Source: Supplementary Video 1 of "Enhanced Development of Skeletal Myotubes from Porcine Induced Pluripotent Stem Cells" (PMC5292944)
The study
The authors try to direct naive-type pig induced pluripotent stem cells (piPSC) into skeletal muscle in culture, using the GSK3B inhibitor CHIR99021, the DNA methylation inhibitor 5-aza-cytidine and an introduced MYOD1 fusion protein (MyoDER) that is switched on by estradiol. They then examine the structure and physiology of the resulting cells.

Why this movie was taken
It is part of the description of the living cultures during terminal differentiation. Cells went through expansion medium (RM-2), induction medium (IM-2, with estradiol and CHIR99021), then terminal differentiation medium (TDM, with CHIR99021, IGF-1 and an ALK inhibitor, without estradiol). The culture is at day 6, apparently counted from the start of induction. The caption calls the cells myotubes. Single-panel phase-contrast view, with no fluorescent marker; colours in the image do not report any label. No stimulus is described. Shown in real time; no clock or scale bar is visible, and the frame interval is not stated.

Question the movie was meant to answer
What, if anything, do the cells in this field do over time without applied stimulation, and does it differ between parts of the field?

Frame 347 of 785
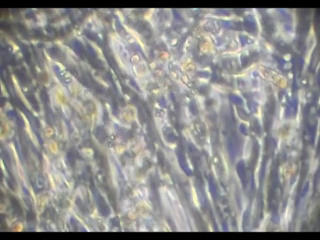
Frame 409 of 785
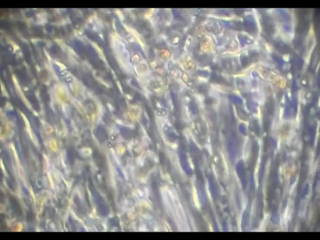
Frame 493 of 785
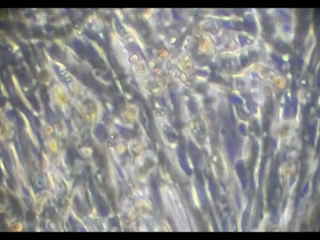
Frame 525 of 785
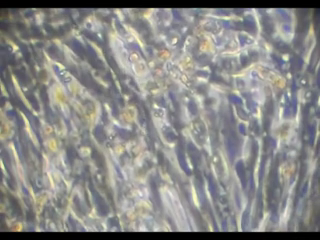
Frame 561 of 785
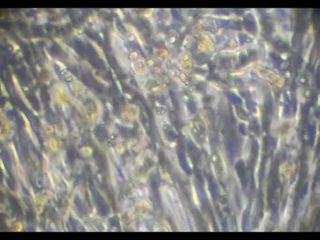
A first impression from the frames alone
After the first long rest, slides of the left-hand band are repeatedly followed by a central contraction, with two similar lags near the end. My notes give these left-to-centre pairs: about 343 then 347, 449 then 451, 561 then 583, 665 then 671, 703 then 717, and 737 then 751. The last two lags are both about 14 frames. This corrects my summary, which named only two such cases. The clear slides before the rest (about 63, 185, 233) had no prompt central follower. Inference: coupling from left to centre, by stretch activation or electrical spread, may have appeared or strengthened during the recording. The centre fires often in 347-611, so chance pairing is likely there. The pairs at 665-751 are more informative. The weak slide at 635-647 had no prompt follower, and the contraction near 781 had no clear left-hand leader.

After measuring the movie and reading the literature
No detectable link between two twitching muscle patches
In one movie of pig stem-cell-derived muscle, a central patch twitched within 24 frames after 6 of 7 twitches of a left patch, but 5.5 of 7 are expected by chance because the centre twitches so often, so the movie does not show a link, though it is too short to rule out a weak one.

The needed test, whether left slides are followed by central contractions more often than chance, came out against the claim. A central contraction followed within 24 frames of 6 of 7 left slides after the rest; shifting one record against the other gives 5.5 of 7. The experiments that would settle cause (pulling the band, blocking gap junctions, imaging calcium here) cannot be run on these files.

The events are real. Optical flow shows two patches that can each move without the other, well above the rest noise, at times close to those the reader gave. The pairing is weaker. In 3 of 6 listed pairs the left patch clearly leads (665-671, 701-717, 735-751). At 343-347 it leads by no more than the timing error. At 447 the centre is already rising, and at 559 the centre contracts before the left slide that was paired with 583. The last two lags do agree, about 16 frames each. Across all seven slides, however, the lags are 4, 0, 18, 36, 6, 16 and 18, so only 3 of 7 are near 14.

The change at the rest has a simpler reading. Before it the centre contracted twice, so 0 of 3 clear slides with a follower is expected (61%). A weak slide at 119 did have one. Afterwards the centre contracted about every 25 frames. Late in the movie the patches have similar intervals, and two lags within four frames occur in 58% of placements of the last three slides.

Two results lean the other way: with template-derived onsets, short lags and tight lags each reach p=0.08. The tests are also weak. Implanted coupling was detected at best in 55% of simulations, by lag spread alone, and never by median or count. So the movie does not support coupling, and does not exclude a weak or occasional form.

Mechanism is untested. Central strain in the late slides has no consistent sign. Electrical spread measured elsewhere is much faster than 14 frames. In the one other movie opened, 7 of 552 spot pairs show such a lag where about 28 are expected by chance, against 140 for near-zero lag. A region on the right precedes the centre suggestively, but not after correction (p=0.10).

The paper already describes random, regionally active, asynchronous myotubes. For these two patches in this one field, that description suffices: the centre became active, while a new link to the left is not shown.

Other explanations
1. Left-to-centre stretch activation, about 10%. For: 3 of 3 late slides (665, 701, 735) precede a central contraction. Against: central strain along the fibres in the late slides is -0.1, +0.3, -0.7%, with no consistent stretch; 2 of 6 listed pairs are not left-first. The strain estimate is coarse; no pulling experiment exists.
2. Left-to-centre electrical spread, about 3%. For: cultured myotubes can be coupled (PMC5095645). Against: reported speeds of 0.2-2 m/s imply far shorter delays than about 14 frames (roughly 0.5 s at an assumed 30 frames/s); in S2 synchronous regions lag mostly by -1 to 3 frames (range -2 to 6). Untested here: no voltage, calcium or blocker in this field.
3. A common driver or another region, about 8%. For: the right-hand band has the highest score before central onsets (z 2.8). Against: p=0.10 after correction.
4. Tracking crosstalk or held frames as the source of the pairing, about 4%. Against: the patterns separate. For: holding blurs lags by about 4 frames, and some rises are partly recoil (185, 583, 643).

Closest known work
Nearest: PMC5292944, the source (opened, passages). Same: independent, irregular local activity of day 6 myotubes. Differs: no timing between patches. What is left as new is only a null measurement of that timing in one field.
PMC5095645 (opened, passages): rat myotubes on electrodes, near-simultaneous bursts, spread at 150-200 cm/s, coupling attributed to incomplete fusion. Same: spontaneous activity in neighbouring myotubes. Differs: electrical and fast.
PMC6190753 (opened, passages): somewhat random firing at day 19, synchronised by day 31, spread about 0.2 m/s. Same: coordination emerging with time. Differs: days, not one short movie.
PMC7712960, PMC4672046, PMC5760720: search results only, not opened; functional or spontaneously contracting human stem-cell myotubes.

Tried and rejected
Independent components of the flow mix regions. Low thresholds and templates add doubtful left events at 119, 387 and 727 and a central one at 643. Centre-to-left order: no excess. Leader scan: only the right band is suggestive, p=0.10 corrected. My first power check was too favourable and is replaced by a check.
Side lead, not claimed: in S2, 51% of active pixels follow one seed with correlation >0.6 and 25% are below 0.2, so synchrony is wider than the word 'asynchronous' suggests. It may be one branched or fused network, background also correlates (0.78, tiny amplitude), and intensity is read from pseudo-colour.
Not possible with these files: micropipette pulling, gap-junction block, calcium in this field, longer recordings.

